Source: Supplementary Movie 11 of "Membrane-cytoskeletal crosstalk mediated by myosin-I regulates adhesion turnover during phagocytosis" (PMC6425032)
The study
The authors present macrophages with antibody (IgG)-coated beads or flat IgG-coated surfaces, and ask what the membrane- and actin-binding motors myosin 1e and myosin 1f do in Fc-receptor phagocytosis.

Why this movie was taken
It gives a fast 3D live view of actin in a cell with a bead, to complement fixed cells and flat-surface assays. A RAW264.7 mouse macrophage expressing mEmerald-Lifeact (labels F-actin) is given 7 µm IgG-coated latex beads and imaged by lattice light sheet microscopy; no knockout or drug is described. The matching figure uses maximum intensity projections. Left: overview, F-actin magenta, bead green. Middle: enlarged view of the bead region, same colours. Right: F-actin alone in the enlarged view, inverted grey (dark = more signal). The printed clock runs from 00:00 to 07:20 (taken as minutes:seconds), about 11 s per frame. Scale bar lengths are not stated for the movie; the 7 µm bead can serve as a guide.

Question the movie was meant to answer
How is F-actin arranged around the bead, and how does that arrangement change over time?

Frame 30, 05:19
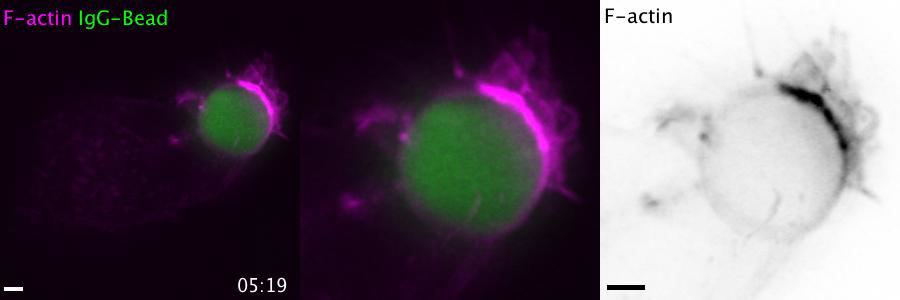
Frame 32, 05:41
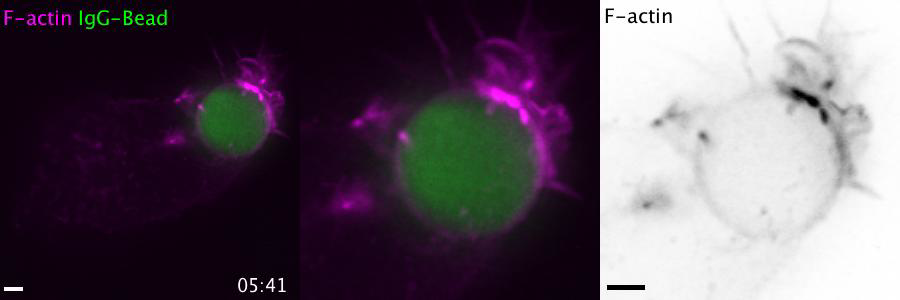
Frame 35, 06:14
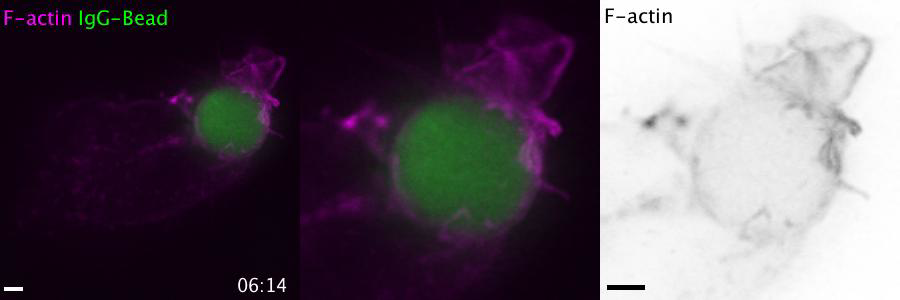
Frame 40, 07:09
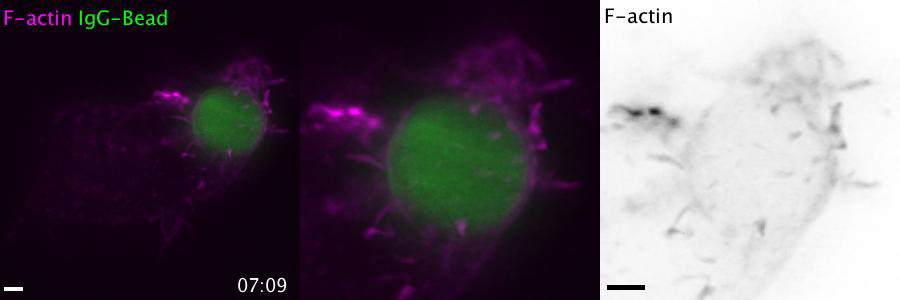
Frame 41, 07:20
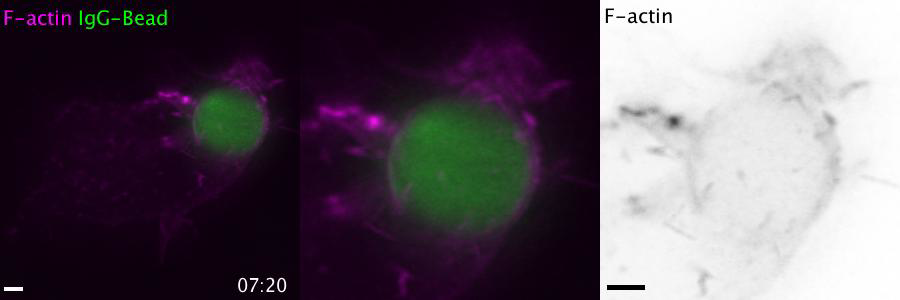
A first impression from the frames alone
Spikes, then a rib-edged veil, then a rounded mesh: a possible macropinocytic ruffle started at the closure site. Seen: thin spikes and a faint ruffle rise beyond the arc from 04:57. Straight spikes lengthen by 05:41-05:52, a veil framed by sharp straight edges spans them by 06:03-06:14, and it softens into a rounded mesh by 06:36-06:58 before dimming. Established: RAW macrophages can make ruffles with filopodium-like struts carrying a veil (tent-pole ruffles) that may form macropinosomes. Inference: convergence of the phagocytic rim may hand its signalling or surplus membrane to a macropinocytic programme at the same place. The notes called this a veil, surplus membrane or ruffling, but did not consider fluid uptake or strut-veil order.

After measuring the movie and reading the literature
Actin ruffle rises where macrophage finishes engulfing bead
In one filmed cell, as a macrophage finished wrapping an antibody-coated bead, a spiky, sheet-like ruffle rose over the far side of the bead and settled into a rounded mesh, but nothing shows that it swallowed fluid, and a second protrusion soon grew at a bare edge of the same cell.

What cannot be tested comes first. Fluid uptake needs a lumen, a tracer or a vesicle, and closure needs an outside-bead stain; this projection of one cell offers none. Cause and mechanism are therefore untested, and everything below is one event.

A macrophage wraps a 7 um IgG bead. The actin plumes that climb the bead merge into a bright arc over its far side by about 04:35. From 04:57, while the arc is still bright, small spikes and a folded sheet rise together beyond it. Over the next minute the arc fades (band mean 222 at frame 27, 64 at frame 35) as the protrusion grows to about 18 um2 in the distal sector and to a median height of about 2.8 um. By 06:03-06:25 it is a polygon with sharp edges; by 06:36 it is a rounded, blotchy mesh that dims but largely keeps its area. Bleaching and a hidden bead do not explain it.

The first reader's picture is largely right, but the order is not. A fold is visible with the first spikes, and the fraction of angles filled 2.25 um above the bead climbs from 0 to 0.47 between frames 27 and 30, before the longest spikes. One right-hand spike seems to become a veil edge; two long left spikes never join it. This is at best a partial tent-pole ruffle.

The shape does not settle macropinocytosis. The outline is brighter than parts of the interior, but internal ridges match or exceed it, as a folded sheet would give. Published lattice imaging shows spherical ruffles that collapse unsealed when PI3K is blocked, and tent-pole forms perhaps peculiar to RAW cells.

Two counts speak against a link to closure. In the same cell, one of two bare margin stretches grew a strut-and-web protrusion, from 0 um2 at frames 29-32 to 8.5-12 um2 at frames 38-40, against at most 2.2 um2 in a cell-free box. In two other movies, 0 of 3 enclosures gave such a veil, though single planes could miss it; an apparent repeat was an out-of-focus bead. For a link: the distal veil is two to three times larger and appears just before the arc fades.

The paper uses this movie only for moving plumes, and Fig. 3i seems to stop before the veil. Fig. 1d and Supplementary Fig. 1d show a closing cap without one. A later preprint describes a bright cap after enclosure, matching the arc but not the veil. I conclude that this is a real RAW-type ruffle at the rim of one cup: a known structure in a setting I did not find described. A fluid gulp after particle uptake remains possible but unlikely.

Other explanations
1) Macropinocytic hand-off from the closing rim with fluid trapped (about 8%). For: right cell line, rounded outline, partial struts. Against: no lumen resolvable, internal ridges match or exceed the outline, no vesicle seen to leave, sheet not strictly after struts, bare margin also protrudes, 0 of 3 events in other movies.
2) Background ruffling by coincidence (about 40%, one branch of the best explanation). For: bare-margin V at f36-41; a further actin-rich fold on the near side of the bead at f28-41. Against: larger size and timing of the distal veil; left-lower margin quiet; n = 1.
3) Passive surplus membrane sagging back (about 3%). For: stays at the rim and dims. Against: fresh spikes and folds imply new polymerisation; area does not collapse by f41.
4) Display artefact, hidden bead, bleaching or splice (about 1%). Against: checks.

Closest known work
Nearest: PMC8355319 (opened): lattice light sheet of macropinosome formation in FLM, BMDM and RAW; about 88% by ruffle collision; tent-pole forms may be unique to RAW; with PI3K inhibition even fully spherical shapes collapse without sealing. Same: ruffle type and technique. Differs: no bead. It cites Condon 2018 (tent-pole ruffles, LPS-activated RAW), which my searches did not return and I did not read.
PMC13142426 (opened): preprint with Krendel as author; Lifeact RAW cells on IgG targets; ring persists through enclosure, then a bright actin cap over the bead. Same: cell, probe, cap. Differs: passages read report no strut-edged veil afterwards.
PMC8585483 (opened by keyword): actin teeth, myosin-II closure, actin shell; no ruffle at closure in passages read.
PMC7948798 (opened by keyword): ruffles roll over particles to form cups; they precede rather than follow closure.
PMC8042924 (opened by keyword): Rac1 ruffles without tent poles that buckle when Rac1 is switched off; no bead.
PMC6304743 (opened by keyword): shared machinery of phagocytosis and macropinocytosis.
LEFT AS NEW: only the setting, one strut-edged ruffle at the far rim of an FcR cup as its actin arc fades.

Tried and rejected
Movie 1 loop beyond an enclosed bead first looked like a repeat with a lumen; the brightfield overlay showed it rims an out-of-focus third bead. Hidden second bead in the main movie: rejected. Bleaching as cause of dimming: rejected. Lumen by line profile: inconclusive. First sizing of the bare-margin protrusion crashed and was redone with a cell-free box and a second margin stretch as controls. Nine literature searches returned no title or abstract on a ruffle specifically after phagosome closure; coverage is open-access titles and abstracts only.

